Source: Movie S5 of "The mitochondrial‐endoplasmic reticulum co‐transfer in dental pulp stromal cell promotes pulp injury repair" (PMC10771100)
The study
The authors culture dental pulp stromal cells (DPSCs), injure some with LPS, and study the passing of mitochondria from healthy donor cells to injured ones. They ask whether contact between mitochondria and the endoplasmic reticulum (ER) matters, and alter it through Mitofusin 2 (Mfn2), a protein linking ER and mitochondria.

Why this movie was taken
It is one of a set on mitochondrial motility in donor-type DPSCs: untreated (Movie S4), Mfn2 silenced (this one) and Mfn2 overexpressed (Movie S6). Mfn2 was silenced with a lentiviral construct, called siRNA in the caption. Red is mito-mRFP, which labels mitochondria. Single panel, red channel only; no ER or recipient-cell label is shown. Live confocal imaging; the methods give a 15 s interval, not confirmed for this file. The file has 350 frames but only about 14 distinct images. No clock or scale bar. Human or rat origin is not stated for this movie.

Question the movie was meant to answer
How are mitochondria distributed, and how do they move, in a DPSC with Mfn2 silenced?

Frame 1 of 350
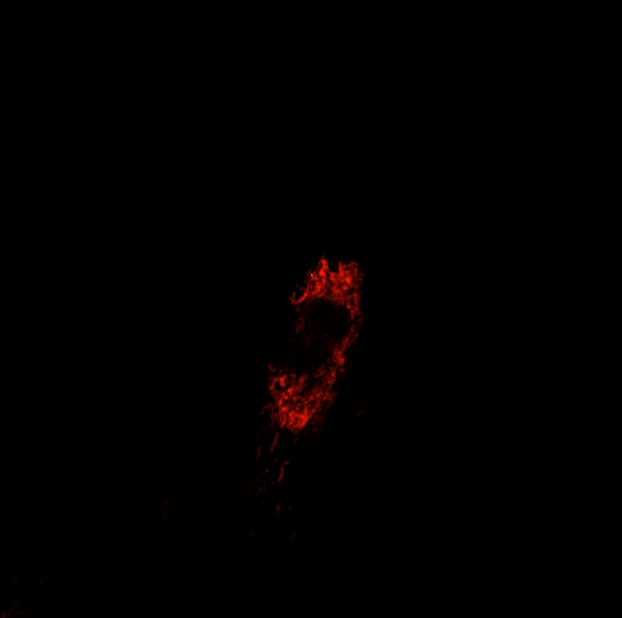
Mitochondria in this dental pulp stromal cell are crowded around the cell body, with few out in the periphery. Mito-mRFP marks dense, tangled caps on either side of an unlabelled oval, almost certainly the nucleus, and a narrower band of mitochondria joins the caps along one flank. Beyond the lower cap lies only a sparse mix of short rods, dots and a few longer, curved threads, lined up along what is probably a cell extension. Fainter mitochondria elsewhere probably belong to neighbouring cells.

In stromal cells generally, kinesin and dynein carry mitochondria along microtubules, with Miro and TRAK proteins as adaptors, while fusion and fission reset their length. Mfn2, an outer-membrane GTPase, promotes fusion and helps link mitochondria to the ER; in neurons it also binds the Miro/TRAK machinery. Silencing it could therefore fragment the network, loosen ER contacts and slow delivery to the cell edge, where a donor cell would hand mitochondria over.

The perinuclear crowding fits that expectation but doesn't prove it: the cell is thickest around its nucleus, and untreated cells also cluster mitochondria there. The long threads in the extension show that fragmentation is not complete, and one confocal plane can cut long mitochondria short. Within the packed caps, individual lengths can't be resolved. The ER is unlabelled, and motility can only be judged from later frames.

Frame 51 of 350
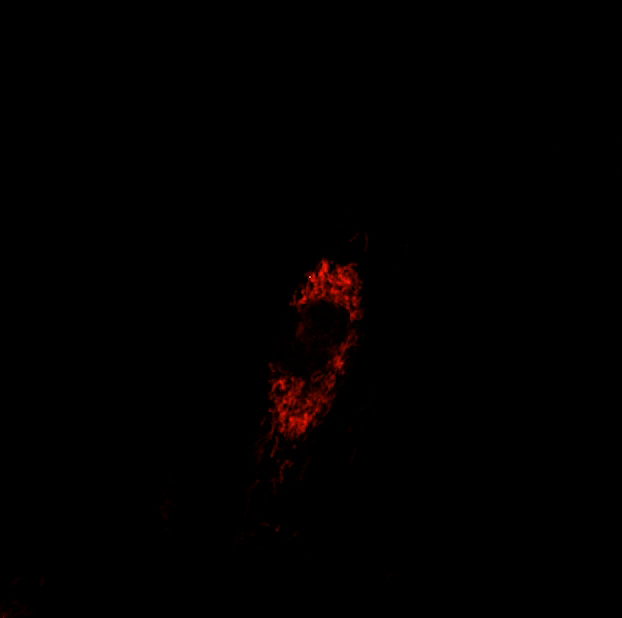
Two mitochondria outside the caps are making probable outward runs with Mfn2 silenced, while most stay packed around the nucleus. Beyond the upper cap, a slim rod appears just off the cap's flank midway through the interval, then lies about a quarter of a nuclear length farther out. A slanted rod that has emerged beside the lower cap advances toward the extension by about a third of a nuclear length. Each keeps its slope and similar length, and faint mitochondria far from this cell barely move, so kinesin-driven travel along microtubules fits better than drift. With only two sightings each, identity isn't proven.

In the extension, one short rod appears farther from the nucleus early in the interval and then stays put, consistent with a run and pause, and a neighbouring rod becomes hooked without travelling.

Both caps creep very slightly toward the extension while the tangle inside them rearranges, which suggests local jostling rather than export. The flank band thins to a near-gap beside the upper cap, so mitochondria there have pulled apart or left the focal plane. Mfn2 loss evidently leaves some motility; whether it is reduced needs the untreated cell.

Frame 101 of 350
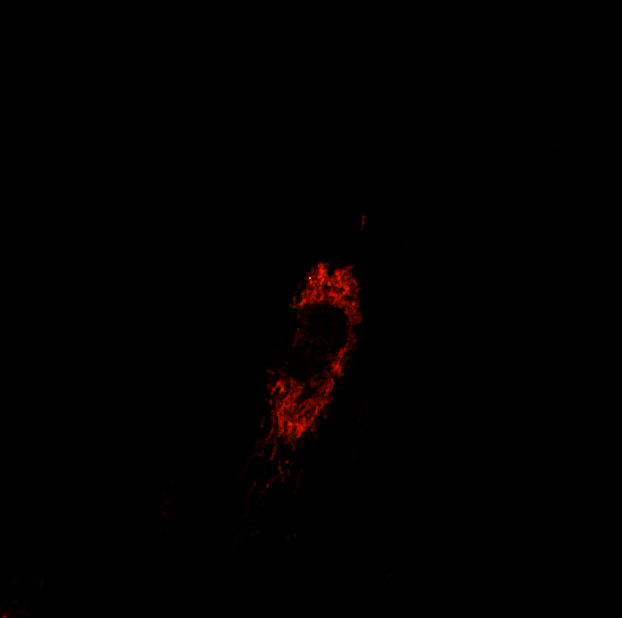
Peripheral mitochondria are still travelling with Mfn2 silenced, while the bulk stays beside the nucleus. Beyond the upper cap, the slim rod moves out by another quarter of a nuclear length early in the interval, then holds its place. Three evenly stepped positions along one line at similar length make a microtubule-based run and pause the best reading; a shorter thread just behind it vanishes, and could have joined it or left focus. The slanted rod beside the lower cap advances a little early in the interval, then stops.

In the extension, the hooked mitochondrion gives way to a short rod with dots beside it, and later a longer oblique thread appears below. Fission followed by elongation or fusion could produce this sequence, as could mitochondria tilting through the focal plane. The short rod that seemed to pause farther out fades from its position, so that pause was temporary or the rod left focus.

A faint bridge again spans the near-gap in the flank band, so it was probably no lasting break, though the band stays thin there. Strands in the lower cap look more aligned lengthwise, yet neither cap disperses. Directed traffic exists but involves few mitochondria, and blaming Mfn2 loss for that needs the control.

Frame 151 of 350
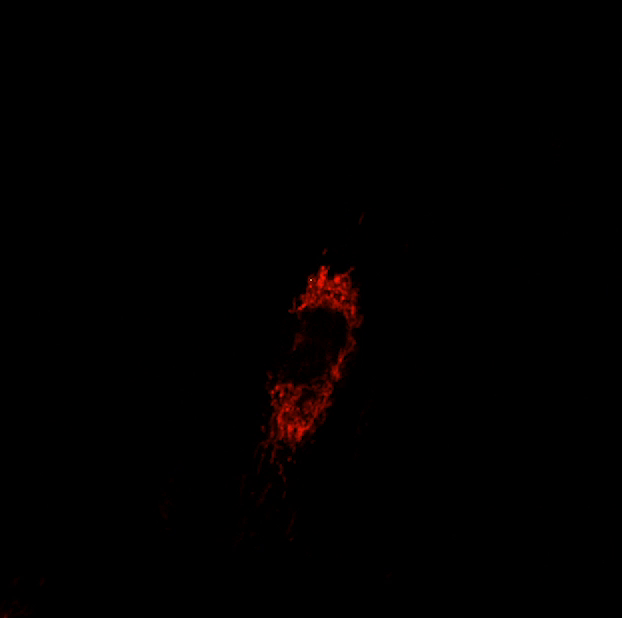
The slanted rod that began beside the lower cap is carried out along the extension again, so long-range transport can still occur with Mfn2 silenced. It lies farther from the nucleus in each successive image, by rather more than half a nuclear length in this interval and by about one nuclear length since it first emerged. Its length stays much the same and its path is continuous, so one travelling mitochondrion fits better than a different rod each time. Kinesin on microtubules with outward-facing plus ends would explain the run, the halt and the resumption. A neighbouring oblique thread shifts outward less, then nearly stops.

Beyond the upper cap, a small mitochondrion appears just off its tip, then hardly advances. It may have split off, or may still be joined outside the focal plane.

The nucleus, both caps and flank band also shift slightly together toward the extension while distant cells stay still. The rod parked beyond the upper cap does not follow, which favours the nucleus and its surrounding mitochondria being repositioned over the whole cell moving, if that rod belongs to this cell. The shared shift is much smaller than the slanted rod's displacement. The caps rearrange internally without dispersing, so most mitochondria remain perinuclear.

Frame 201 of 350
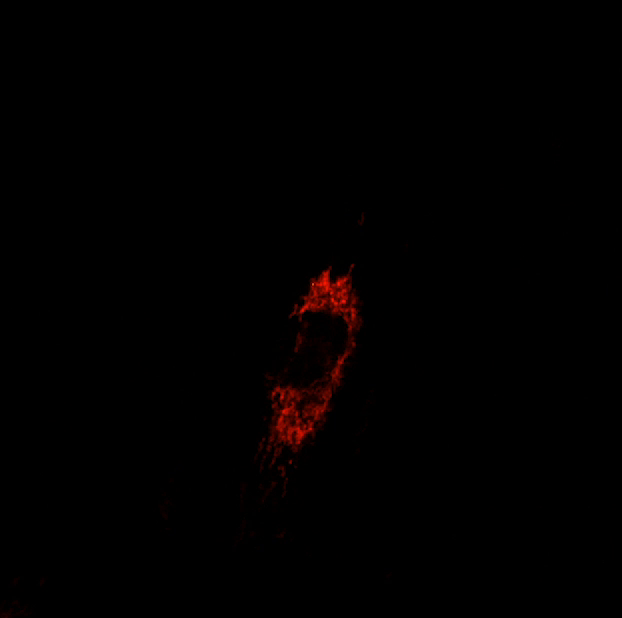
The outward transport in the extension has not continued: the slanted rod I took to be travelling first stalls, then can no longer be followed. It keeps its position and slope early in the interval while shortening and dimming; later only a short oblique piece lies nearby, not clearly farther out. Motor detachment or anchoring could explain the stall, and reorientation or leaving focus the loss. So transport here looks intermittent, and I can't claim sustained delivery to the edge.

The small mitochondrion beyond the upper cap disappears from its outer position, and a dot then sits at the cap's tip before it too is gone. Dynein-driven return and rejoining is possible, as is a focus change. Nearer the lower cap, one thread breaks into beads and later looks rod-like again, so the beading doesn't establish lasting fission.

The flank band's clump spreads into a more even strand, probably by local sliding. The caps again creep slightly toward the extension, but most mitochondria remain perinuclear.

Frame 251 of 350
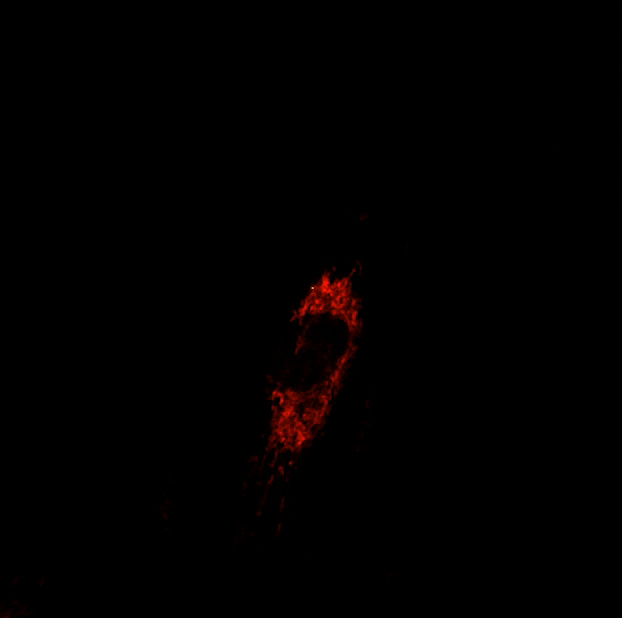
Mitochondria in the extension are again spreading outward, so the earlier stall was not a general arrest with Mfn2 silenced. A rod aligned with the extension appears well beyond the others early in the interval, then barely advances. It may have been delivered by kinesin, but a faint, crosswise mitochondrion lay nearby before, so pivoting into line or entering focus is as likely. Nearer the nucleus, another rod hardly moves at first, then lies farther out by about a quarter of the nuclear length, if it is the same one. Neighbouring pieces now form a longer file, which alignment on shared microtubules would explain without requiring fusion.

Beyond the upper cap, a short mitochondrion appears, then lies slightly closer to the cap in a curved form; brief inward pulling or bending is possible. The caps and nucleus continue their small shared shift toward the extension, too little to explain the rod's displacement. Most mitochondria still remain perinuclear, so traffic looks intermittent and involves a minority.

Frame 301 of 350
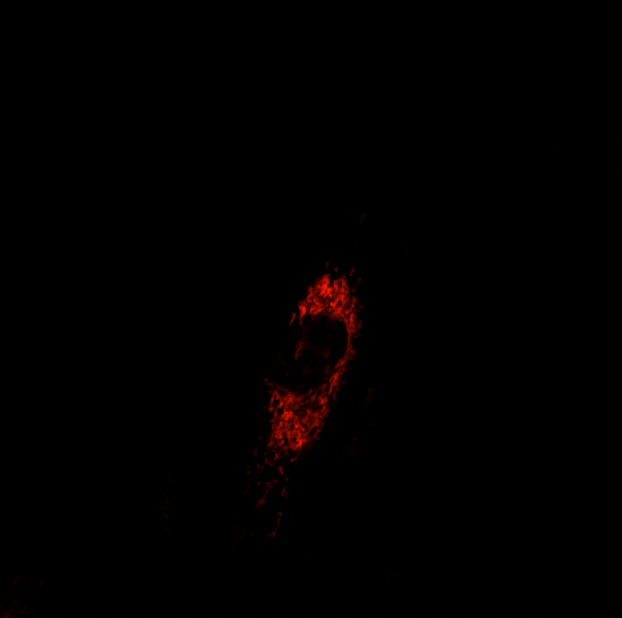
Mitochondria in the extension look more broken up, and the clearest movements are now inward. The outermost rod first extends back toward the nucleus while its far end stays nearly fixed, then becomes a beaded strand with a bent tip. Fusion with the next rod in the file could lengthen it, but that neighbour may instead have recoiled into the small curl now lying nearer the nucleus. Beside it, a thread's far end pulls slightly nucleusward and thickens, consistent with dynein pulling or passive shortening. Beyond the upper cap, the curved mitochondrion of the last interval is gone from its place and a similar rod lies against the cap's flank, about a fifth of a nuclear length inward: probable dynein-driven return, if it is the same one.

Near the lower cap, threads become short rods and dots. At the upper cap's edge beside the nucleus, a mitochondrion separates in two steps and stays put, the clearest candidate for fission so far. Reduced fusion after Mfn2 silencing would favour fragments, but earlier beading partly reversed, and a focal shift could hide connecting segments.

The caps look more open inside yet do not disperse, so most mitochondria remain perinuclear.

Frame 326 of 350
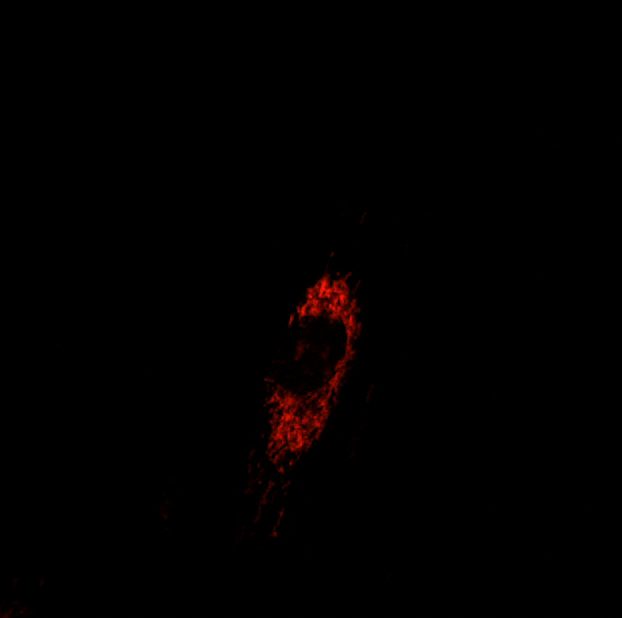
Mitochondria in the extension regain length, so the fragmented look of the last interval was at least partly reversible. The thread whose far end had pulled nucleusward and thickened is now long and slender, reaching outward by roughly a fifth of the nuclear length while its near end barely moves. Kinesin drawing out a tube held near the nucleus would explain this, as could end-to-end fusion with an unseen piece or tilting back into focus. If it was fusion, remaining Mfn2 or its relative Mfn1 could support it. The outermost strand straightens with its far tip fixed, as if anchored there, and the small curl beside the file gives way to a short straight rod and a dot.

Beyond the upper cap, a bright dot now lies farther out than the one seen before, with a faint thread trailing from it to the cap. The cap may be extending a thin tubule rather than releasing a fragment. In other cells the kinesin KIF5B pulls such tubules from mitochondria, and in fibroblasts with Mfn1 and Mfn2 both knocked down this continues [PMC7478960]. The mitochondrion that separated at that cap's edge remains apart, which modestly strengthens the fission reading. The caps only rearrange internally, so most mitochondria stay perinuclear.

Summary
Dental pulp stromal cells generally move mitochondria along microtubules with kinesin and dynein, while fusion and fission reset their length. In this Mfn2-silenced cell, mito-mRFP shows most mitochondria in two caps beside the nucleus, joined by a band along one flank, from frame 1 to frame 326. The caps rearrange internally but never disperse. The band nearly parts by frame 51 and is faintly bridged again by frame 101.

A minority in the periphery moves intermittently. Beyond the upper cap, one rod travels out by about half a nuclear length (frames 26–76), then stays parked. A slanted rod emerges beside the lower cap and travels along the extension by about one nuclear length, with a halt on the way (frames 26–151), then stalls and is lost by 201. Rods again lie farther out by 251. One mitochondrion beyond the upper cap probably returns inward by 301. Extension mitochondria look beaded and shorter by 301, then partly regain length by 326. One mitochondrion separates from the upper cap's edge by 301 and remains apart at 326. Nucleus and caps creep together toward the extension throughout, more slowly after about frame 226. Fourteen distinct images at 15 s would span only three to four minutes, but that interval is unconfirmed.

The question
The movie answers this partly. Distribution is clear: mitochondria are predominantly perinuclear, with sparse rods, threads and dots beyond the caps; the extension beyond the lower cap holds only about 3–5% of this cell's signal throughout. Motility is less certain. Most mitochondria only jostle locally, while a few make outward runs and pauses (best supported at 26–76 and 26–151), at least one probably moves inward (251–301), and apparent breakage is partly reversed (301–326). Sparse sampling and focal changes make many identities doubtful, though the two long runs can be followed through three or more images. In Movie S4, an untreated cell also crowds mitochondria around its nucleus, so crowding alone is not a sign of Mfn2 loss; there, however, a nearly continuous file of mitochondria fills one process to the edge of view, unlike the sparse extension here. That is one cell per condition and cannot show that Mfn2 loss caused this pattern or reduced motility; matched tracking across more cells is needed. With no ER, recipient-cell or knockdown readout here, the movie says nothing about ER contacts or transfer.

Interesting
1. The nucleus and caps shift together by a fifth to a quarter of the nuclear length while distant cells stay still. Outlying mitochondria beyond the upper cap and far down the extension do not follow. If these belong to this cell, nuclear repositioning is likelier than migration of the whole cell. I am fairly sure of the shift, but unsure of its cause. Nuclear, membrane and microtubule labels, with myosin or dynein inhibition, would test this, and mitochondrial tracks should be corrected for it.

2. Mitochondria in the extension bead and later look elongated again. This could be reversible constriction without division, fission followed by fusion through residual Mfn2 or Mfn1, pulling out of thin tubules by kinesin, or focal change. My confidence is low. Fast volumetric imaging with matrix photoactivation and Drp1 labelling would separate these.

3. The outermost strand changes length and shape while its far tip stays nearly fixed (251–326). The tip may be anchored, perhaps to microtubules, actin or remaining ER contacts. My confidence is low to moderate, because the strand's identity is uncertain. ER and cytoskeleton co-imaging, with brief nocodazole or latrunculin treatment, would test anchoring.

